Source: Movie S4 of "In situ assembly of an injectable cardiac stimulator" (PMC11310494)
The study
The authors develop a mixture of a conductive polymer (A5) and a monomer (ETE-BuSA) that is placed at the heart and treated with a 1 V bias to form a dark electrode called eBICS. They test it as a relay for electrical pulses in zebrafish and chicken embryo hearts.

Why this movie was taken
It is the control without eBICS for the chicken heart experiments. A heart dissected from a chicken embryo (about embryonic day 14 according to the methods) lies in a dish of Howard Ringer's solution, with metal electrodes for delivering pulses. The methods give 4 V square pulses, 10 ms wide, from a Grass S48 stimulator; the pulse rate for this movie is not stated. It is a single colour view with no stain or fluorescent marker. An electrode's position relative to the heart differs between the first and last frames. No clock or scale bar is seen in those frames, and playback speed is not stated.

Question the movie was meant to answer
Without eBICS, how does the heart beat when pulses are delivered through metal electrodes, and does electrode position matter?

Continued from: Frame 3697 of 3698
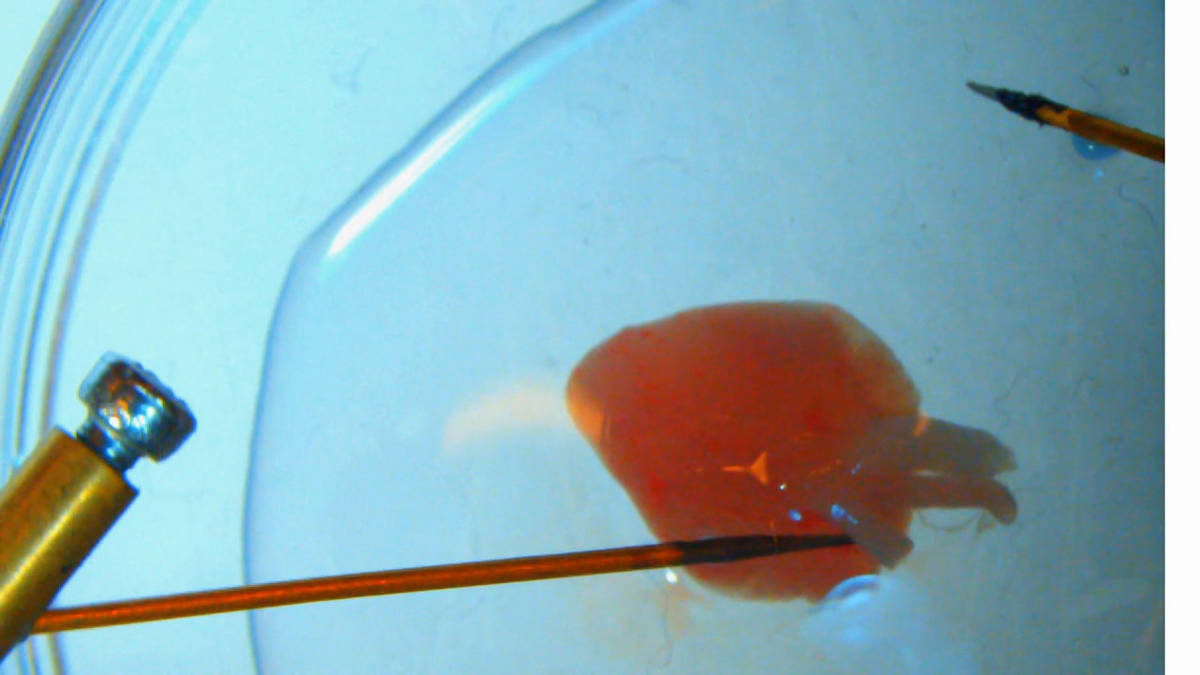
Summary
The isolated embryonic chicken heart is myogenic: pacemaker cells near the venous inflow fire, gap junctions spread the impulse, and calcium release shortens the muscle. A pulse can pace it only by bringing enough non-refractory myocytes to threshold. With no clock or known playback speed, times are frame numbers.

Before any contact, the heart beats slowly and irregularly: nine beats in about 1,800 frames, with gaps of about 40 to 360 frames. Each narrows the ventricles by about four per cent. Under the first symbol (about 344–640), with neither tip touching, there is one beat, about 120 frames after onset. From about 1830 the electrode pushes and turns the unanchored heart. With the tip resting near the apex, four beats come in quick succession (1912–2042); a still contact at the basal edge gives none (2400–2545). Two more unmarked beats follow near 2843 and 2892. Under the second symbol (about 3074–3445), with the electrode across the base, the heart goes from rest to about 15 contractions. Four more come after the symbol ends, and the heart is quiet from about 3570. Tone changes followed the lighting.

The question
Largely answered. When neither metal electrode touches the heart, marked stimulation does not raise the beat rate above the spontaneous level: one beat in 300 frames, against about one per 200 overall. This agrees with the authors' legend, which reports no activation when eBICS is not touching the heart.

Position does matter in this heart. With one electrode lying across the base, probably against atrial or basal ventricular muscle, beating starts with the symbol at about one beat per 24 frames. Contact is the likeliest reason, because less current then bypasses the tissue through the Ringer's solution. In the authors' chicken heart with eBICS against the atrium (Movie S3), sparse spontaneous beats also give way to rapid ones under the symbol. Pulses are not visible, so one-to-one capture is unproven. Heart pose and electrode spacing changed along with contact, and each arrangement was marked only once.

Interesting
First, the spontaneous rhythm is slow and uneven, and several beats begin with a small movement about 14 frames before the ventricles narrow. This is probably atrial contraction followed by the atrioventricular delay. The long pauses could come from slow pacemaker firing or exit block. I am confident of the beats, less so of the chamber order. Surface electrograms from atrium and ventricle would test it.

Second, a still tip near the apex was accompanied by four closely spaced unmarked beats. Stretch can excite isolated ventricle (PMC5400084), but unmarked pulses are equally possible. Confidence in the cause is low. Repeating the contact with the stimulator disconnected, and with a stretch-activated channel blocker, would separate them.

Third, beating outlasted the second symbol by more than 100 frames, with lengthening gaps. Late pulses or an imprecise symbol is the simplest reading. Post-pacing beats are a real alternative: in guinea-pig hearts, rapid pacing can be followed by either suppressed or excited beats (PMC4332283). Recording the stimulus on the same time base, with calcium imaging, would decide.

